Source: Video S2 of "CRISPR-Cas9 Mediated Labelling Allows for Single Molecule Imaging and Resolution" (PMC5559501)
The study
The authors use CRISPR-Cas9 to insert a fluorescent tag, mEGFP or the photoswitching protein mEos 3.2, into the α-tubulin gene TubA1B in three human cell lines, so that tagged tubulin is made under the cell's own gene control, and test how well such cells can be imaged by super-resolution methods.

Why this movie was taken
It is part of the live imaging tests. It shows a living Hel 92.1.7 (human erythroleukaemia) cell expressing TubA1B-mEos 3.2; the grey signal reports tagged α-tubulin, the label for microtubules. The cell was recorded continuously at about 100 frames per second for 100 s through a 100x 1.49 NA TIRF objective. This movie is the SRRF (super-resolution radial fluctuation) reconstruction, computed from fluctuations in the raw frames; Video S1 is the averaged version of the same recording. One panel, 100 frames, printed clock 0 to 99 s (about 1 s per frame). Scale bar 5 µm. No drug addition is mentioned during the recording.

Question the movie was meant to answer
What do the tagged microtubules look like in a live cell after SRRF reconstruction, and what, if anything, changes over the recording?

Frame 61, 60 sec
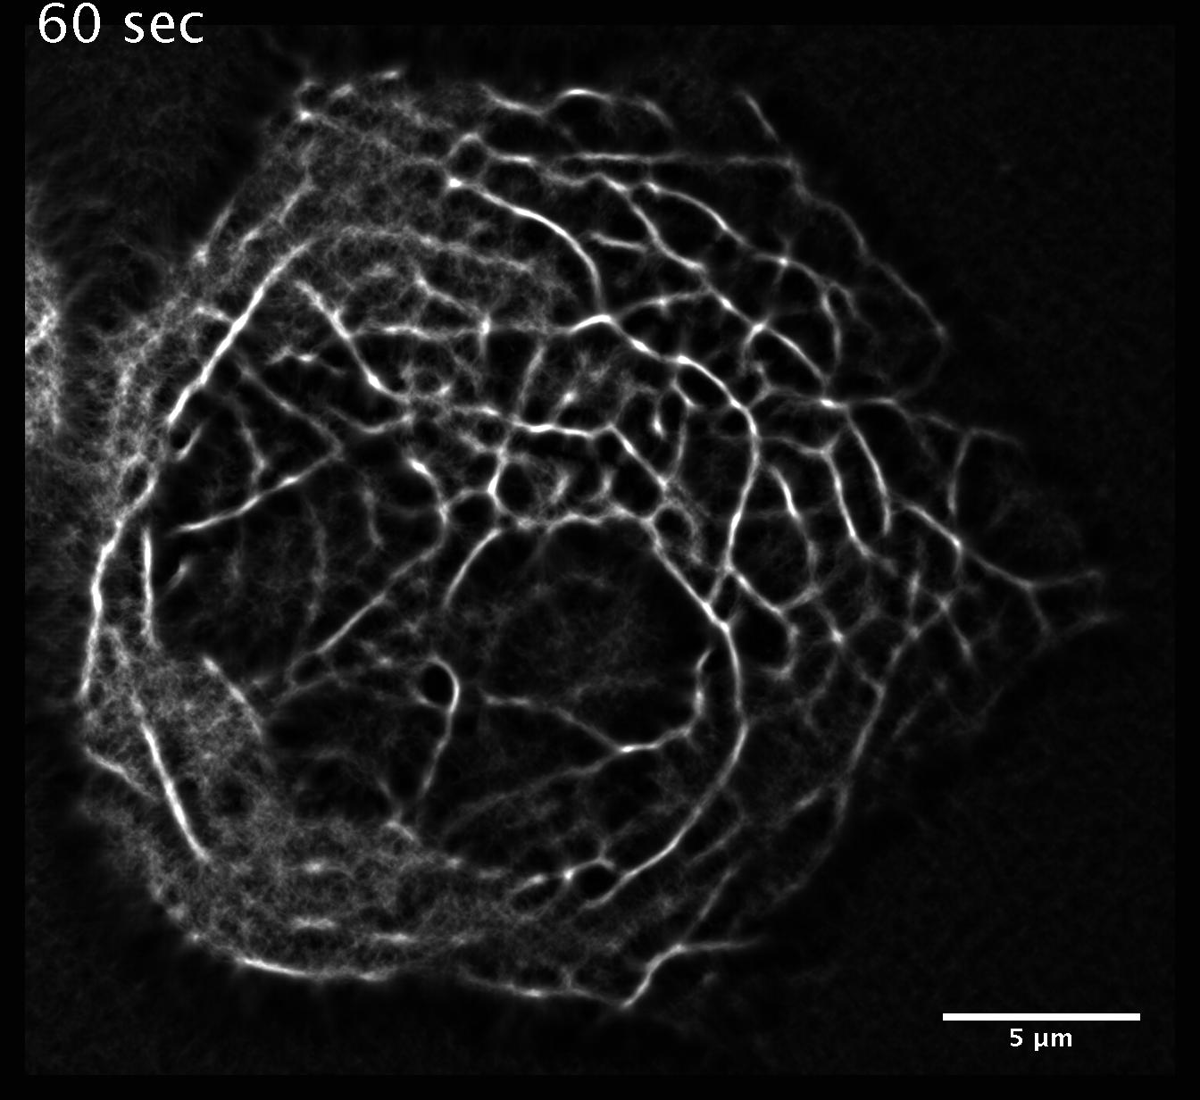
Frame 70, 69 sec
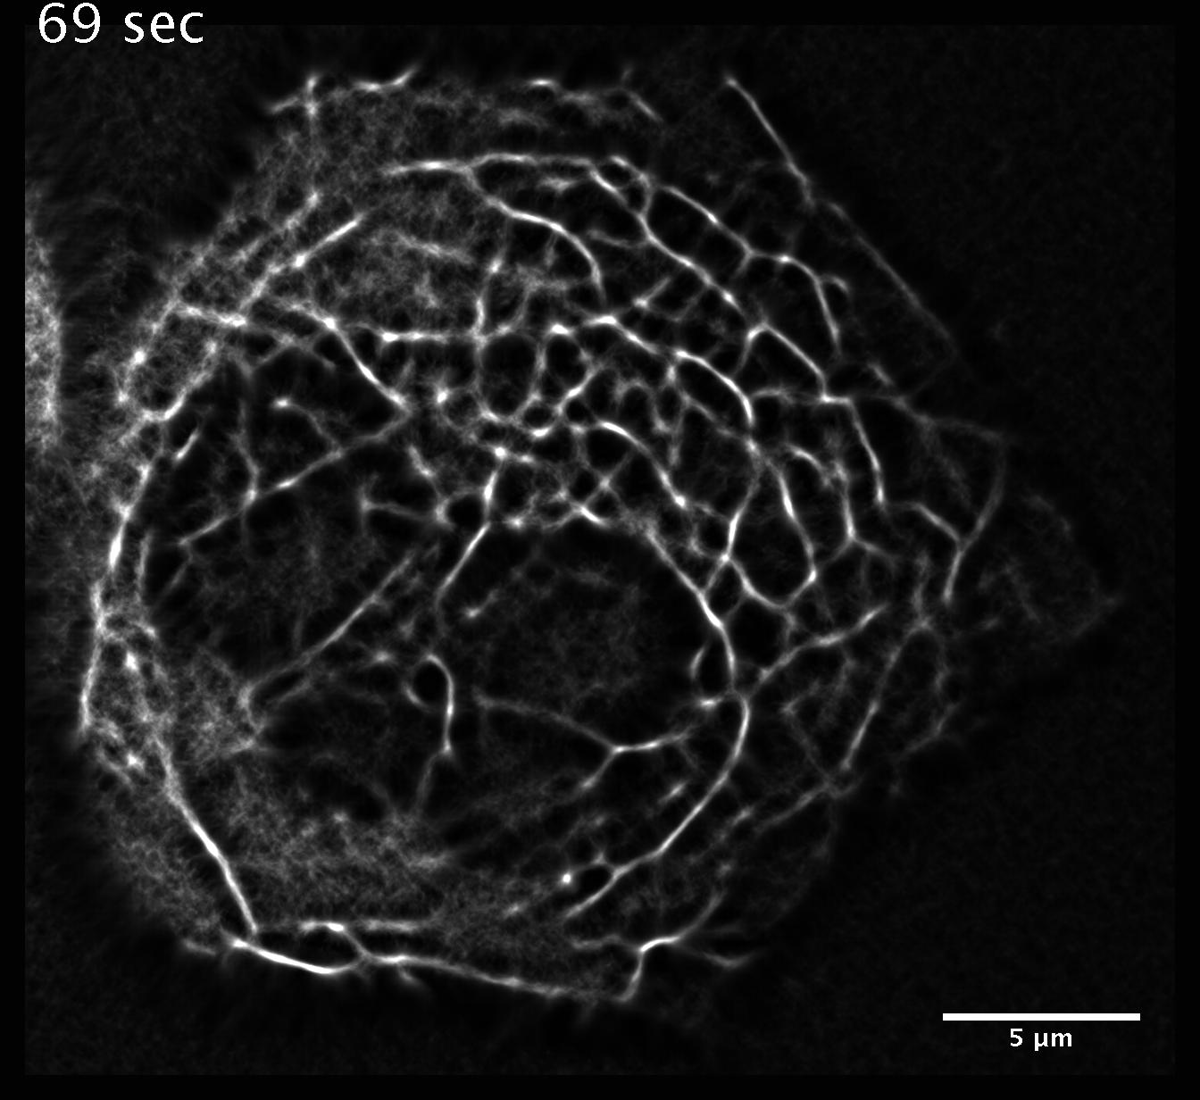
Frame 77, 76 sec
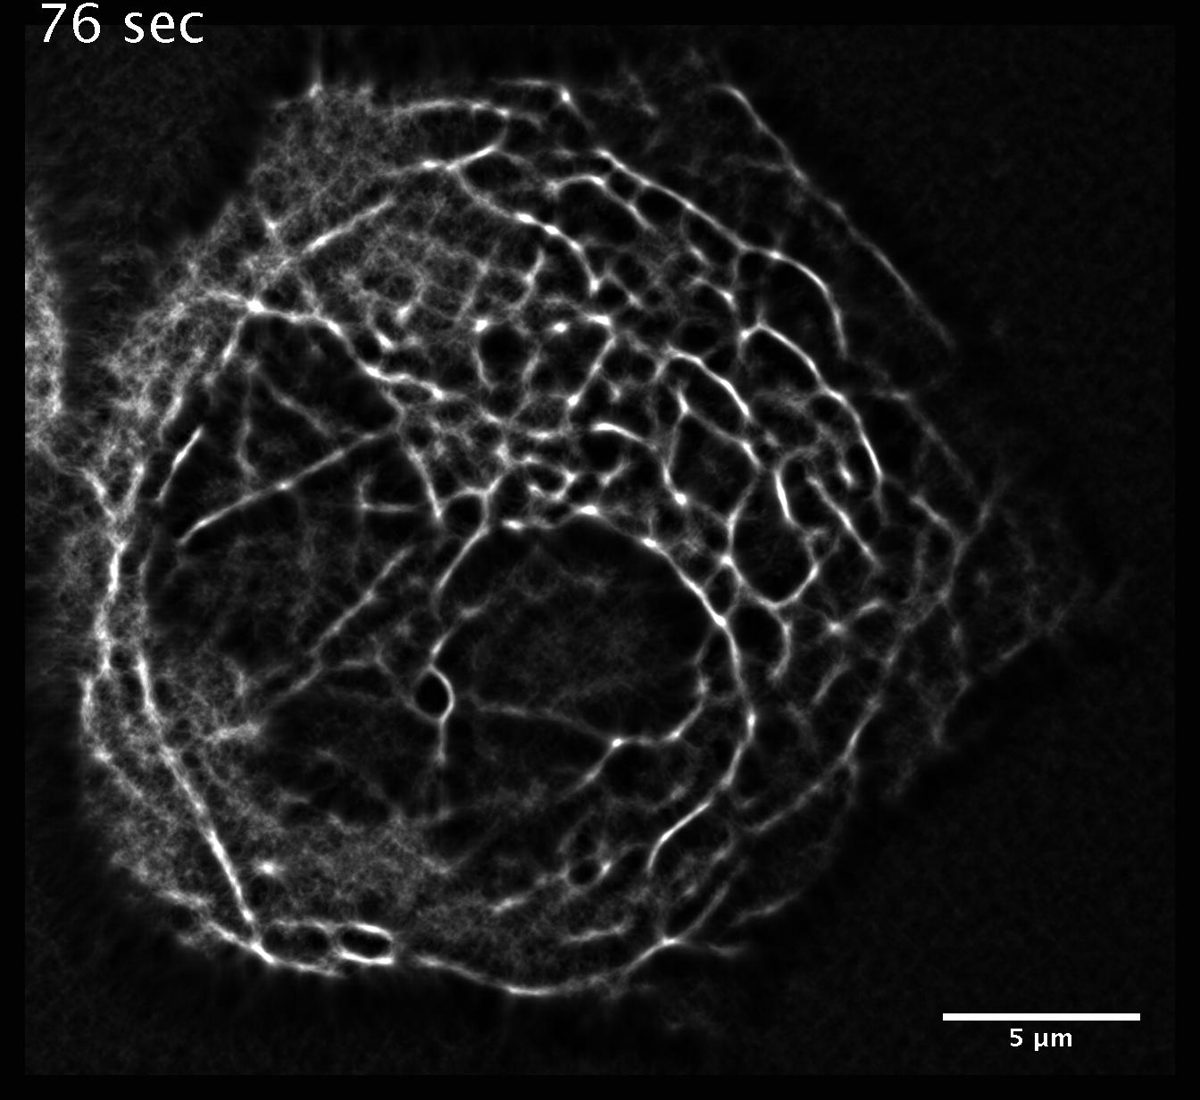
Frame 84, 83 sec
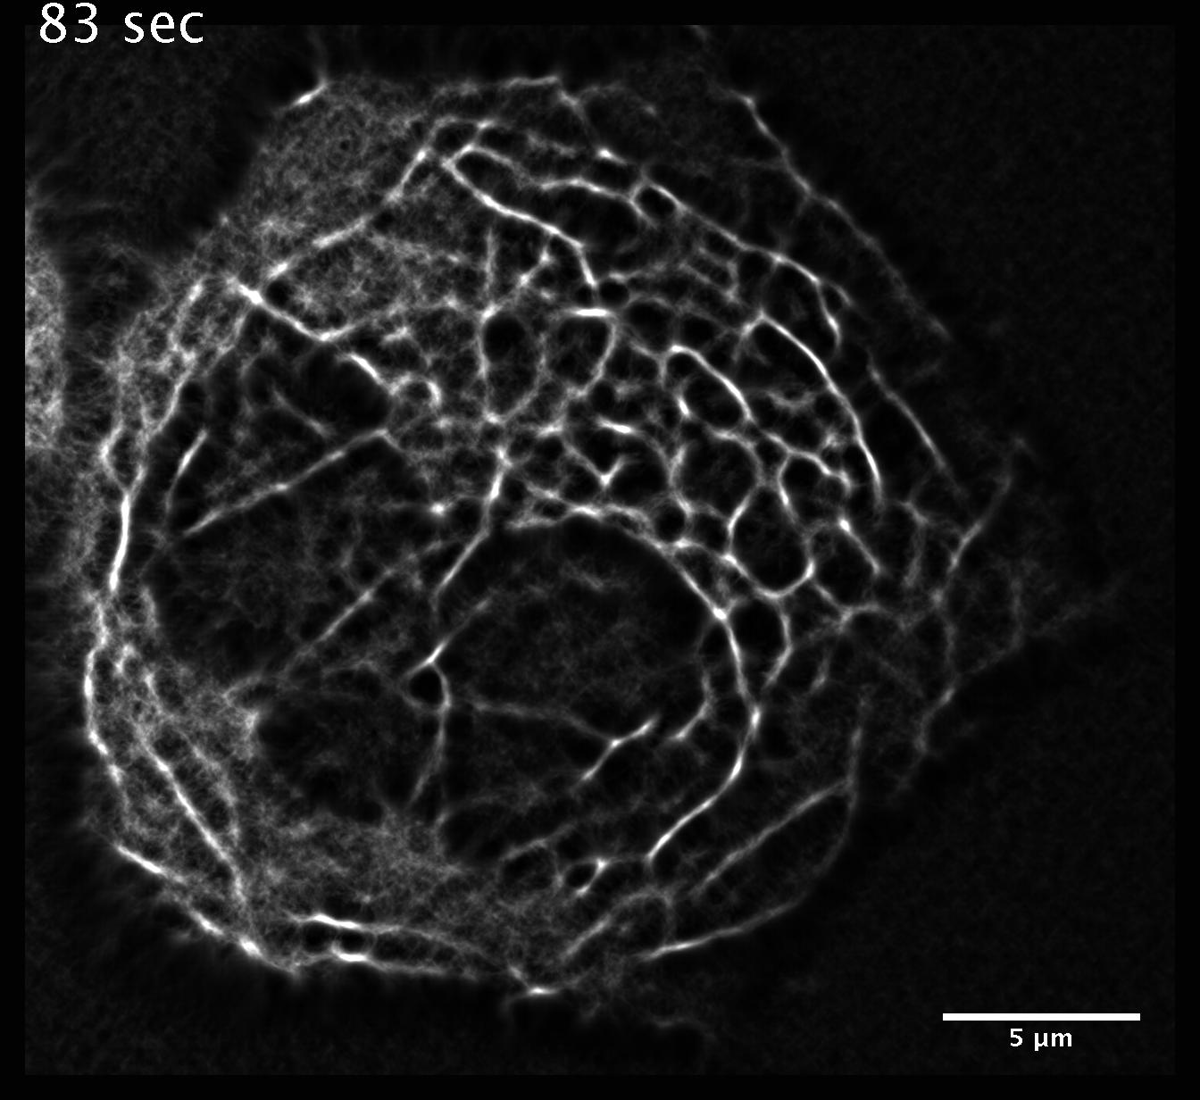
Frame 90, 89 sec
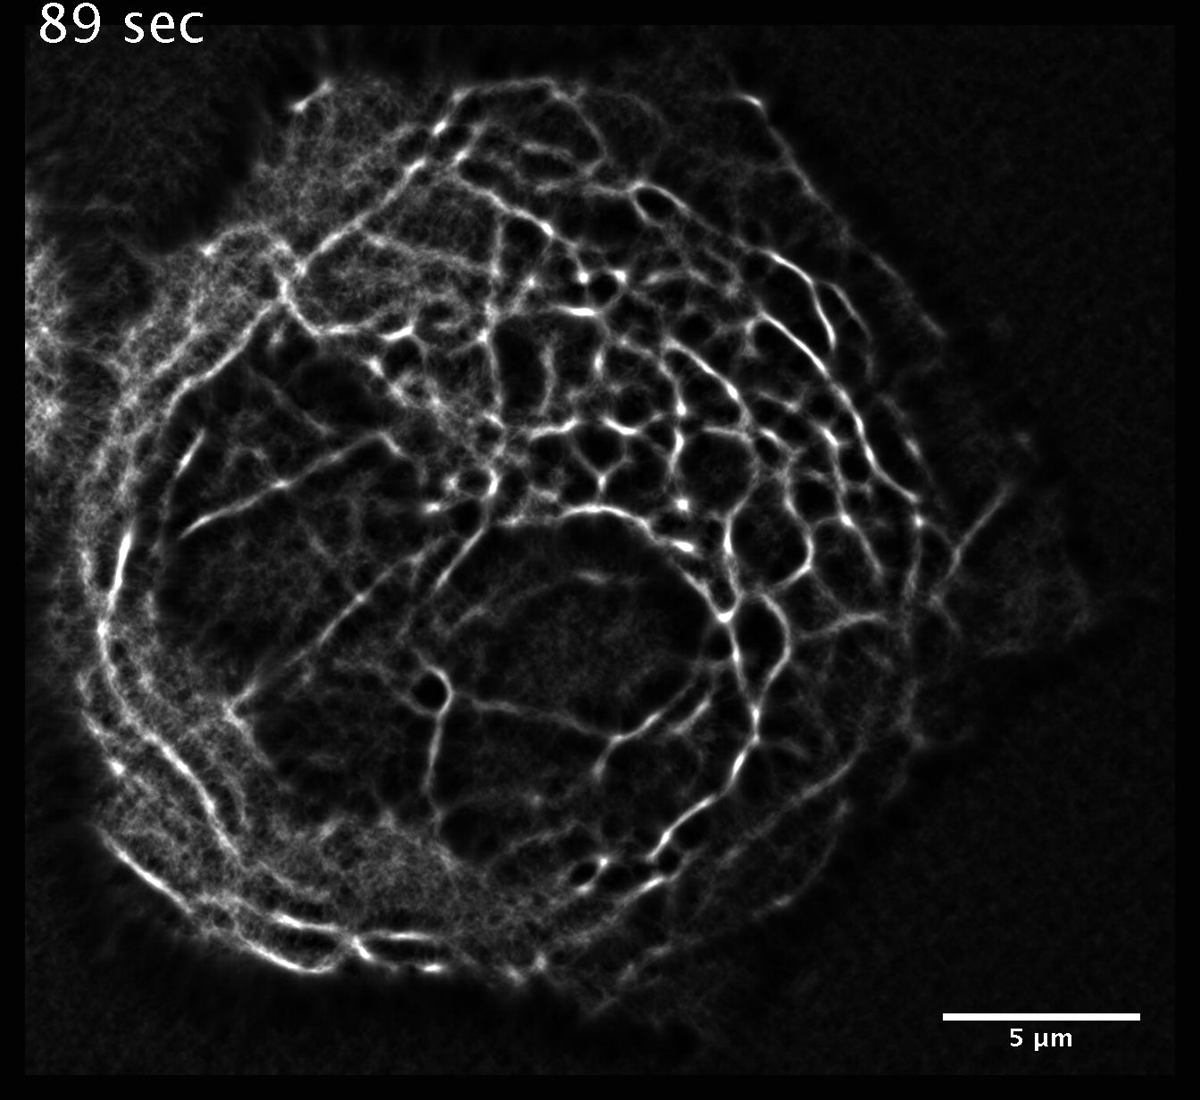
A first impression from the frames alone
A short isolated rod shows both ends, lengthens, then holds its place for tens of seconds. Seen: a short segment becomes distinct next to the flank at about 60-62 s. It looks longer by about 73 s, roughly 1 µm of gain by eye, and then stays within a few tenths of a micrometre to 99 s while the flank exchanges partners beside it. The notes do not describe it. Inference: with few crossings nearby, it may be a cleaner test of slow end growth than the lower-flank candidate, because the gain is gradual and the rod does not sweep sideways. It could also be a fragment left by severing, or a tilted filament whose in-focus part lengthens.

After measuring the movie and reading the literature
Isolated rod is probably part of longer filament
In one living cell, a short bright rod that seems to grow is more likely a stretch of a longer microtubule or small bundle that became visible as its neighbours moved away, although a brief real extension cannot be ruled out.

A thick band of microtubules runs along the left flank of this living HEL cell and borders a dark area. The first reader saw a short rod inside that band which seemed to show both ends, grow by about 1 µm and then stay still. This is one rod in one cell.

The main limit comes first. In frames 61-70 neither movie proves filament below the rod (0 of 10 frames each), and the averaged signal there could be a brightness edge. Raw frames, a z-stack and a growing-end marker are not available. A short real extension therefore remains possible, at about 12%.

The rod itself is real. Its core is a peak in 40 of 40 frames from 61 to 100, in both SRRF and averaged movies, and it hardly moves. But it does not appear at 60 s: the SRRF movie has a spur there in frames 54-58 and averaged frames 54-56 show a peak at the same place.

The lengthening is not gradual. The rod measures 0.5-0.9 µm for ten frames, jumps to 2.2 µm by frame 74, returns to about 1.3 µm within two to five frames depending on threshold, and then flickers. What makes it look long is a dim tail, present from frame 71 in 29 of 30 SRRF frames and 21 of 30 averaged frames. The end of the bright core is therefore not the end of the filament during that time.

How the tail arrives matters most. Clear peaks at three positions spanning half a micrometre first appear in the same frame, 72, close to their final place, after a faint trace in frame 69. The flank beside them had already moved a few tenths of a micrometre away. SRRF signal beyond the upper end also rose briefly, while the straight microtubule nearby did not brighten. That favours an existing strand being uncovered. The upper-end evidence is weak: the averaged movie supports it in 1 of 5 frames, and later a true upper end is possible.

The cause is untested. My simplified simulation dimmed a weak filament by about half beside a bright edge but did not create a sharp false end in a stronger one. SRRF contrast, crowding and tilt may all contribute. The nearest paper opened, on eSRRF, already reports artefacts, non-linearity and failure to separate close bundles.

The source paper does not describe the rod, and its figures stop at 30 s. What remains is one example of why apparent filament ends should be checked against the averaged image. It is not a clean test of microtubule growth.

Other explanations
- Real extension of the lower end, frames 71-74, about 12%. For: no tail in 10 of 10 earlier frames in either movie, then tail in both; the advance at threshold 100, 1.00 to 1.98 µm in 3 s, is about 20 µm/min. Against: three positions light up in the same frame, S2 brightens briefly beyond the other end, and the tail stays dimmer than the core (71.9 against 187.8), unlike an equal continuation.
- Tilt or local focus, part of the best explanation and not separable from SRRF contrast. For: S2 brightens on both sides of the core in 71-75. Against whole-field focus: the straight microtubule fell from 128.3 to 110.5.
- Severed fragment, about 5%. For: both ends look free in 61-70, and the upper end may be real later. Against: the tail persists in S2 in 29 of 30 frames, and no cut was seen.
- Short microtubule sliding, about 5%. Against: the core does not translate.
- Reconstruction ghost, under 3%. Against: the core is a true peak in 40 of 40 S1 frames.

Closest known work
Nearest opened: PMC10703683 (eSRRF; passages read). It says fluctuation methods including SRRF suffer artefacts and lack signal linearity, that comparison with the diffraction-limited image reveals them, and that SRRF cannot tell apart microtubule bundles close together. Same: close microtubules and the same check against the averaged image. Differs: no apparent filament end followed in time. Left as new: only this one example.
PMC4990649 (original SRRF; passages read): radiality measures local gradient convergence; claims fewer disappearing structures than rival methods, which counts somewhat against a strong SRRF dropout.
PMC7655149 (NanoJ toolbox; not opened, seen).
PMC6698575 (non-centrosomal microtubules in fibroblasts; not opened, seen): the known biology to which a real free rod would belong.

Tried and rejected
- S1 kymograph with fixed background offset: dominated by the flank gradient.
- S1 ridge strength as proof of earlier continuation: a pure edge matches it. Local-peak prominence used instead.
- Single S1 prominence of 3-6: 6.5% of random interior placements exceed 4, so frames were counted instead.
- Offset controls in a check: the lower one probably landed on the straight microtubule (25 of 25 late frames positive) and is invalid; the upper one is clean through frame 75 (S2 2 of 31, S1 0 of 31) but positive in 14 of 25 later S2 frames, so late upper signals are not counted.
- Radial-gradient transform of averaged S1 frames: too fragmented to judge ends.
- Straight microtubule as a second false end: S1 also falls to 0 in its gap, so not claimed.
- Whole-cell brightening: too small to explain the tail.
- SQUIRREL paper PMC5884429: not in the open collection.

